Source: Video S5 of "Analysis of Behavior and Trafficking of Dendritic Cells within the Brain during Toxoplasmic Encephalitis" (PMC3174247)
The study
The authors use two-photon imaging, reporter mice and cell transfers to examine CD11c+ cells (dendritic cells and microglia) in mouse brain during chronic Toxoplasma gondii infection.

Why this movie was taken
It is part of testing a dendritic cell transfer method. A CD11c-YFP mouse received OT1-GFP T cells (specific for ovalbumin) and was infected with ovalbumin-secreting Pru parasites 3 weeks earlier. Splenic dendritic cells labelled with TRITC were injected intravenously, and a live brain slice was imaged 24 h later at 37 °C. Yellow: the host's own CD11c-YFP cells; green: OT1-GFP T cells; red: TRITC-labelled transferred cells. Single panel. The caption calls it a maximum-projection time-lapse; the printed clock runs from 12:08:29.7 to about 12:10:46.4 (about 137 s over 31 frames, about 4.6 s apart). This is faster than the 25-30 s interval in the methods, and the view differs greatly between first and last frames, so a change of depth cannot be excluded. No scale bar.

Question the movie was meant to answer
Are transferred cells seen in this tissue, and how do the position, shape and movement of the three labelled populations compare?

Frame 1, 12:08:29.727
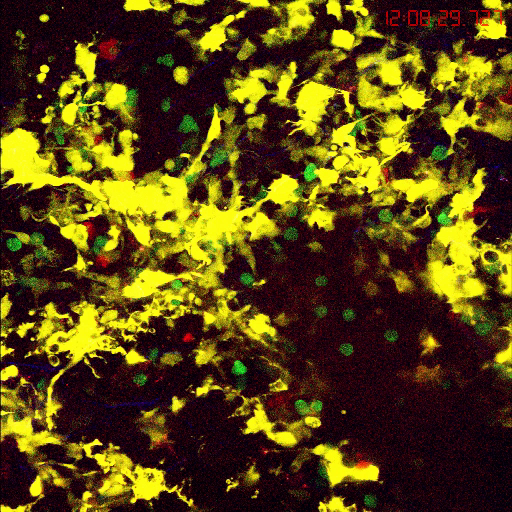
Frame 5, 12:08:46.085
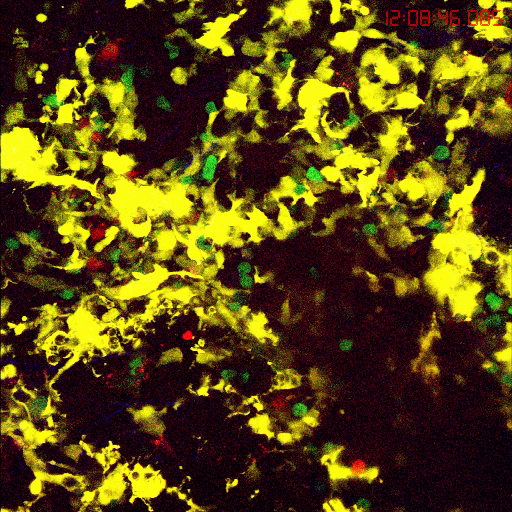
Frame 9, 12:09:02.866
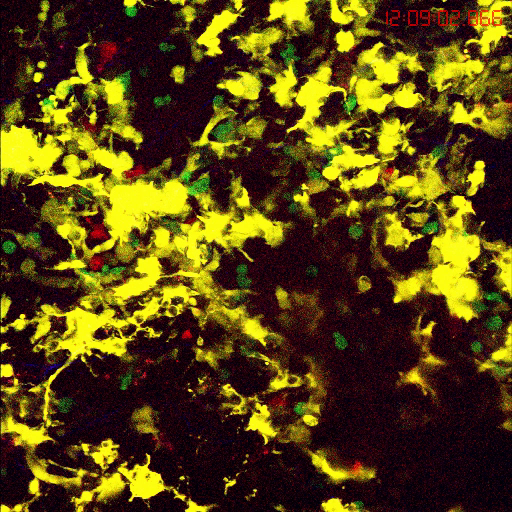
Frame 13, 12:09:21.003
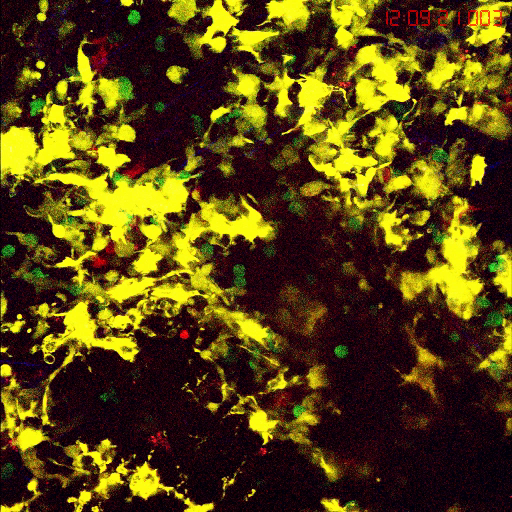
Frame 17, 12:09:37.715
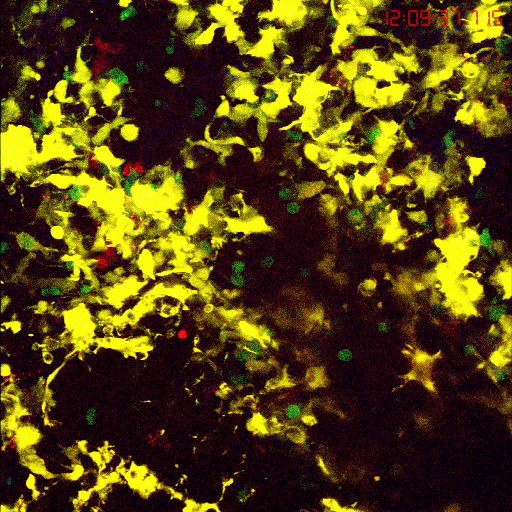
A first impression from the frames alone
Two kinds of 'empty' tissue: a hazy zone with microglia-like cells and a clear zone with collagen-like fibres. Seen: the CD11c-poor region has a diffuse signal, strongest in the TRITC channel, that the other dark spaces mostly lack. Thin second-harmonic-like fibres lie mainly in the clear spaces. From about frame 12 the haze extends into the area where bridging host cells stood, and by frames 22-31 several separate, faint, stellate or rounded CD11c-YFP cells are visible in it. Known: fibrillar collagen belongs to meninges and larger vessel walls, not neural parenchyma, and microglia are spaced apart with branched arbors. Inference: the haze may be parenchyma, and the crowded clusters may be meningeal or perivascular infiltrate beside it. The larger TRITC bodies sit at clusters rather than in the haze, so transferred cells may have reached a border compartment without entering parenchyma. Scattered light, leaked dye or a necrotic lesion could also give haze.

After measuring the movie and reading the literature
Hazy and fibre-bearing gaps in a depth scan
In what is very probably a focus sweep through one piece of infected mouse brain, a fibre-free, faintly hazy area widens beneath an immune-cell layer, but the haze is weak and not specific to the transferred cells' dye, and the fibres cannot prove a membrane border because infected brain tissue grows its own.

No stain, vessel dye or depth record comes with this movie, so the central claim, brain tissue versus meninges, cannot be tested. What follows concerns one field.

The first reader saw something real but read too much into it. The region poor in host CD11c cells differs from the other dark spaces mainly in texture: in 11 of 11 frames sampled it carries practically no second-harmonic-like fibres (at most 0.17% of background, against about 3% in the clear spaces at frame 1). Its red tint is weaker evidence. At frame 1 it is brighter than the clear spaces (39 against 27-28), but by frame 16 the upper clear space is as bright and the far corner of the same region is darker. Blue is even there, and higher than the lower clear space only later. More than half of background green pixels are clipped, and dim host fluorescence loses all green at a red level of 29-40, where the haze lies. Nothing therefore points to TRITC. Adjusting for nearby YFP did not remove the haze, so a modest tissue signal is plausible.

The movie is best read as a focus sweep. T-cell outlines grow then shrink (end-to-middle area 0.75, 49-68 tracks), unlike in time-lapse Video S4 (0.95-0.98, 98-139 tracks). Fibres vanish from the lower space by frame 19 while remaining in the upper one. Host cells at about 1 um/min (Fig 4E) could not clear the bridge in 137 s. The lower space loses fibres without becoming hazy, so a simple two-compartment map fails.

Fibres do not identify meninges in this disease: infection induces strands in parenchyma (PMC7907143), and Video S4 and Fig 6C show them. Conversely, crowded CD11c cells in meninges are documented (PMC4400075; PMC9812409), and S5's sheets differ from the spaced cells of Figs 1B, 2A and 3A. Both readings stay open. The paper does not discuss the zone; Fig 4D appears to crop it out.

The attractive idea, that transferred cells stop short of the hazy tissue, got no support. Of 20 red bodies, one lay in the smooth zone and three in clear spaces (p=0.31); 13 were in crowded areas, as were 111 of 130 T cells. Fig 6C also shows transferred cells in fibre-poor tissue. The practical lesson is that speeds should not be taken from this file.

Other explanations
1. Meninges/perivascular border over parenchyma, about 0.35 (compatible with the sweep). For: sharp exclusion of fibres, straight aligned UL fibres, crowded sheet above separate cells. Against: thin fibres form in infected parenchyma (PMC7907143); BL becomes fibre-free without haze; no marker.
2. All parenchyma with a patchy infection-induced network, about 0.40. For: S4 network with fibre-poor bay; Fig 6C shows a fibre field beside fibre-poor tissue in infected brain. Against: crowded sheets unlike Figs 1B, 2A, 3A.
3. Necrotic/oedematous lesion or leak, about 0.15. For: leak of injected dye occurs in infected brain. Against: no circulating dye given; intact branched cell in the haze.
4. Leaked TRITC, about 0.05. For: excess strongest in red. Against: blue also present; green clipping explains redness; S4 bay carries no red.
5. Cell migration opens the gap, about 0.03. Against: speed and profile tests.
6. Offset/vignetting alone, about 0.05. For: dark corner. Against: does not make a fibre edge.

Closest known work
Nearest: PMC7907143 (opened in passages): SHG fibres in Toxoplasma-infected brain, minimal in naive, dense at vessels and thin in parenchyma; 30 um stacks with 1 um steps. Same: fibres in infected live brain. Differs: no CD11c or transferred DCs, no hazy zone. It removes the premise that fibres mean meninges. It credits an earlier original report that I did not open. 
PMC4400075 (opened in passages): two-photon of trypanosome-infected mouse meninges; CD11c-YFP and T cells crowd the dura, few deeper. Differs: pathogen, intact thinned skull, depth anatomically marked. 
PMC9812409 (opened in passages): CD11c-YFP cells in dura in chronic T. gondii, area 9% to 44%. Differs: dissected dura, no transfer. 
PMC5595162 (abstract only). 
Left as new: only the unexplained, fibre-free hazy area in this one field.

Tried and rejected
Global phase correlation: small drift, cannot explain the loss of the bridge. Frame correlation: does not separate S4 from S5 at 1-5 frames. YFP-glow regression: did not remove the haze. Connected-component haze front: unstable (232, 237, 225, 168, 283, 75, 82 px), not used. Texture-based smooth zone missed much upper haze. Red avoidance against cell-poor control: not significant.

